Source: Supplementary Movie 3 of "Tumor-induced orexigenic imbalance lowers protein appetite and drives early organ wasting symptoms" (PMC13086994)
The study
The authors use adult Drosophila with gut tumours to ask whether factors released into the hemolymph (fly blood), including ImpL2 and upd3, act on brain neurons that make the feeding peptide NPF.

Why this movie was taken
It is the control of a set in which hemolymph from different male flies is added to dissected male brains. Here the donors are mef2TS>+ flies, which have no tumour and no overexpressed factor; the other movies of the set use donors overexpressing upd3, ImpL2 or both in muscle. The frames show an NPF-P1 (dorsal median) neuron expressing the calcium sensor GCaMP7b (NPF>GCAMP7b), as a single colour-coded panel of fluorescence intensity; no colour key is printed. GCaMP brightens when calcium rises. Each frame is a maximum projection of 5 planes 2 µm apart, about 5 s per frame, 90 frames. Hemolymph is added after more than 10 frames; the exact frame is not marked. No clock or scale bar is printed.

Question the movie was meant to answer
Does the neuron's calcium signal change after control hemolymph is added, and if so how and when?

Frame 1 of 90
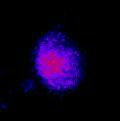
The cell is an NPF-P1 neuron, one of the large dorsal median cells of the fly brain that make NPF, the insect relative of neuropeptide Y. In other work, NPF promotes feeding, and peptide neurons like this one generally release their cargo when firing opens voltage-gated channels and calcium enters. GCaMP7b in the cytoplasm reports that calcium, as a stand-in for activity. The brain has been dissected out, so the neuron keeps its local circuit but has lost its circulating signals. Hemolymph added later would restore sugars, ions, peptides and hormones, which probably must cross or signal through the glial barrier. Because the donors have no tumour and no muscle-derived upd3 (a cytokine) or ImpL2 (which binds insulin-like peptides), this control asks whether ordinary hemolymph, or the act of adding it, moves calcium.

No hemolymph has been added yet, so this is the baseline. The soma gives a modest GCaMP signal, strongest centrally and fading toward its edge, as expected where a rounded cell body thins in projection. GCaMP7b is fairly bright at rest, so this fits resting calcium, though one frame cannot exclude ongoing activity. Faint patches beside the soma may be its neurite.

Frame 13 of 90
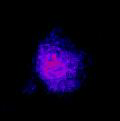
The NPF neuron holds its calcium near resting level for about the first 50 s, then starts to dim. Through frame 11 the soma's GCaMP signal keeps its central peak and shows no step or transient, only a slow loss of about 0.5% per frame, as mild bleaching would give. This fits a resting level, with calcium entry and extrusion roughly balanced. Brief single spikes could still be missed, because 5 s sampling and a slow somatic signal would blur them.

At frame 12 the soma and its nearby process shift together by about 5% of the cell's width and stay displaced, so fluid probably reached the brain then. The soma is about 9% below its baseline at frame 12 and 14% below at frame 13, beyond the earlier flicker. A fall in calcium is possible, since adding hemolymph changes the ions and signals around the cell, but a change of focus at the same moment could also dim it. No excitation accompanies the movement.

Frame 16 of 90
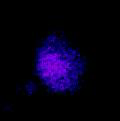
The NPF neuron's GCaMP signal falls steeply over about 15 s. It drops most between frames 13 and 14, then by smaller steps, and by frame 16 the soma is about 36% below its baseline. If this reports calcium, entry has dropped below extrusion, as would happen if the cell fired less and its pumps kept clearing calcium. The hemolymph could cause that by changing ions or bringing in an inhibitory signal, but this is a guess.

The centre, the rim and both sides of the soma lose nearly the same fraction, which fits a cell-wide fall in calcium. The sideways shift was over by frame 12, while most of the dimming came after it, so that shift alone does not explain the dip. A slower change of focus, or absorption or dilution effects of the added fluid, could still contribute. Bleaching does not fit, because the loss is far faster than the slow baseline decline. The soma shows no calcium rise, so control hemolymph, if it arrived at the shift, has not quickly excited this neuron.

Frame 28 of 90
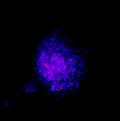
The NPF neuron settles at a low calcium level for the next minute, with neither recovery nor a transient. The soma's GCaMP signal bottoms out around frames 17 to 20 at about 38% below baseline and is still about 36% below at frame 28. Small brighter spots change place from frame to frame, as noise and compression would produce, so they are not local calcium events.

The decline has therefore become a large step to a plateau, not a continuing fall. If the step is real, calcium entry and extrusion have probably rebalanced at a lower set point, perhaps because the cell fires less. The faint process beside the soma is also weaker than at baseline, which fits a change beyond the soma, although its signal is near the noise. A lasting focus change after the fluid arrived could give a similar plateau, but the soma keeps its shape and internal pattern while dimming almost evenly. Bleaching would keep dimming the cell. About 75 s after the cell shifted, nothing shows excitation by control hemolymph.

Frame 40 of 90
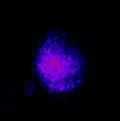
The NPF neuron's calcium signal climbs back, so the low level was a temporary dip. The soma begins to rise at about frames 30 to 32, is already some 10% above its lowest level by frame 34, and gains faster from there. By frame 40 it stands at about 84% of baseline, having regained more than half of what it lost, and a brighter core has re-formed.

If this reports calcium, entry has slightly overtaken extrusion again, perhaps because firing or resting channel activity recovers as the brain adjusts to the added fluid, or because something in the hemolymph slowly excites the cell. The rise is slow and graded, unlike the sharp transient a strong burst of firing would give. Bleaching cannot explain a rise, and no tissue movement accompanies it, although a gradual return to focus remains possible. The tapered edge of the soma regains signal with the centre, while the separate faint process is still too close to the noise to show a clear rise. Control hemolymph has not driven a sharp excitation.

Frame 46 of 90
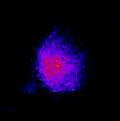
The NPF neuron's calcium signal rises fastest here and passes its starting level. The soma gains about 4% of baseline per frame, matches baseline at frames 44 and 45, and is about 10% above it at frame 46, with no sudden jump or peak. The rise is therefore now more than a recovery from the dip. Widely used GCaMPs respond to a single spike with half-rise times near 100 ms (PMC10060165), so a climb this gradual is probably not set by the sensor. If it reports calcium, entry is exceeding extrusion by a small margin, probably through slowly increasing tonic firing or a modulatory input, not a burst.

A delayed effect of control hemolymph, perhaps its sugars or peptides, is now harder to dismiss. The two sides of the soma brighten in the same proportion, so the brighter side only shows the asymmetry it had at rest, and the change fits calcium rising across the cell body. The nearby process fluctuates frame by frame but averages above its level in the dip, so it may share the rise. Slow rebound from the dip would also fit.

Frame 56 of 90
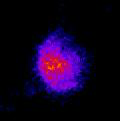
The NPF neuron's calcium signal keeps rising well above its resting level, though more slowly toward the end. The soma climbs almost every frame, from about 10% above baseline at frame 46 to 25% at frame 50 and 38% at frame 56, with no sharp peak or decay. The last few frames gain less, but so little time has passed that this is a slowing and not an established hold. If the signal reports calcium, entry still exceeds extrusion while the gap between them narrows, as slightly faster tonic firing or a slow modulatory input would produce.

The soma's centre, rim and two sides brighten in nearly the same proportion, as a rise in calcium throughout the cell body would do. The cell stays in place and keeps its outline and internal pattern, which makes a large focus change less likely. Its tapered extension also brightens, while the separate faint process stays dim. Control hemolymph could be having a delayed effect, but rebound from the dip or a slow spontaneous change would look the same.

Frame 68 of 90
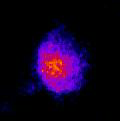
The NPF neuron's calcium signal makes its last gains and nears a ceiling. The soma moves from about 40% above baseline to roughly 45% around frames 60 to 64, and reaches its highest level, just over 50% above baseline, at frames 67 and 68. That is about 2.5 times its level in the dip. Each frame now adds much less than at frame 46, so the rise is slowing smoothly. The patchy pattern inside the core changes between frames, as noise and compression would make it, so it does not show local calcium events.

If this reports calcium, entry and extrusion are coming back into balance at a higher level. A rise lasting about three minutes that slows as it goes fits slowly increasing tonic firing or a modulatory input, perhaps from control hemolymph, better than a burst. The whole soma brightens in proportion, and its extension and the nearby process are also stronger than during the dip, which fits a change beyond the soma's core. Slow rebound, or gradual calcium loading in a dissected brain, could look the same.

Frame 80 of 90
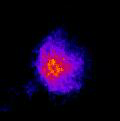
The NPF neuron's slow calcium rise ends here, and its signal begins a gentle decline. The soma stays about 50% above baseline through roughly frame 74, then slips to about 45% above by frame 80. The loss is small but steady from frame to frame, so it is a trend and not flicker. If the signal reports calcium, entry and extrusion are close to balance, probably with higher tonic activity than at rest. The decline, about 0.4% per frame, is close to the 0.5% per frame lost during the baseline, so mild bleaching of the sensor could produce it while calcium itself stays steady. A slight fall in activity would look the same.

The end of the rise argues against continuous calcium loading in a failing cell, which should keep climbing. The nearby process remains faint but stronger than in the dip. About 400 s into the recording, the neuron has shown no sharp transient, so with control hemolymph present it has changed only slowly.

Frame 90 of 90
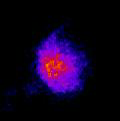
The NPF neuron stays well above its resting calcium level to the end, but its signal keeps sagging. The soma slips from about 45% to 40% above baseline between frames 80 and 90, about 8% below its highest level, with no transient. The pace is unchanged and resembles the loss during the baseline, so bleaching over a steady calcium plateau is a simple reading, and slowly falling activity is another. The nearby process and its more distant patch stay faint, yet both remain clearly above their level in the dip, so the rise probably extends beyond the soma.

Over 445 s, the soma dimmed from frame 12, lay about 37% below baseline until about frame 30, crossed baseline near frame 45 and peaked about 50% above it near frames 67 to 72. Control hemolymph caused no fast excitation. A delayed rise remains possible as its effect, but fluid addition, rebound or spontaneous change could explain the same course. One cell without a hemolymph-free control cannot separate these, so this dip and slow overshoot are part of the background against which donor-factor responses should be judged.

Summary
NPF-P1 neurons make the feeding peptide NPF. In peptide neurons generally, firing opens calcium channels and the calcium entry drives peptide release, while pumps restore rest. GCaMP7b reports the balance between entry and extrusion in the soma, here in a dissected brain given hemolymph from tumour-free flies.

The soma held a nearly steady signal for about 50 s (frames 1–11). At frame 12 (55 s) the cell shifted abruptly, which probably marks fluid arrival, and the signal fell to about 37% below baseline by frame 17 (80 s). It stayed low until about frame 30 (145 s), climbed fastest around frames 40–46, crossed baseline near frame 45 (220 s) and peaked about 50% above it at frames 67–72 (330–355 s). It then sagged about 8% by frame 90 (445 s), at a pace that bleaching could explain. Percentages are of displayed intensity, read from the colour scale. The soma kept its shape and changed almost evenly throughout, so a calcium dip and slow rise fit better than focus drift, though without a reference dye this is not proven.

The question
Yes, the neuron's signal changes after hemolymph was probably added: a dip within about 25 s of the cell's shift, then a rise over about three minutes to a level well above baseline. There is no fast excitation. The shift at frame 12 is a likely marker of addition, but the exact frame is unmarked, so latency is approximate.

The paper's other control (hemolymph from esg>+ flies) repeats the course in another neuron: it dips about 23% by frame 18, regains baseline near frame 33 and ends about 20% above it. Dip and overshoot are therefore common to both controls, while their size varies. The upd3 cell also dips and overshoots, and the ImpL2 cell dips and returns almost to baseline. The cells given tumour hemolymph or hemolymph with both factors fall and stay low, so in this set the telling difference may be the missing recovery. Each movie shows one cell, some move or decline before addition, and there is no vehicle control, so neither phase can be assigned to hemolymph itself.

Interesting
1. The soma dips, then overshoots its baseline. This could be inhibition followed by rebound, or an effect of fluid addition followed by slow excitation by sugars or peptides. Confidence is high for the time course, low for the cause. Test with saline addition, a co-expressed calcium-independent red protein, and voltage recording.

2. The brighter side of the soma stays about 20% stronger than the other through rest, dip and overshoot. A constant ratio points to structure, such as thicker cytoplasm or the position of the nucleus, more than to local calcium. Confidence is high for the asymmetry, moderate for this reading; a nuclear marker and single-plane imaging would decide.

3. A tapered extension of the soma and the faint patches on the other side both weaken in the dip and strengthen later. Either may be neurite sharing the calcium change. Confidence is low, since both lie near the display floor. Test with a membrane marker and imaging of neurites and terminals.

4. What a rise would mean for feeding is unsettled. NPF neurons as a group have been found to promote feeding (PMC5369665), but a preprint using mated females found that activating a type it calls P1 (posterior) reduced intake, and lowering NPF there increased it (PMC13596182). Whether that is the cell shown here, named dorsal median, is unclear.

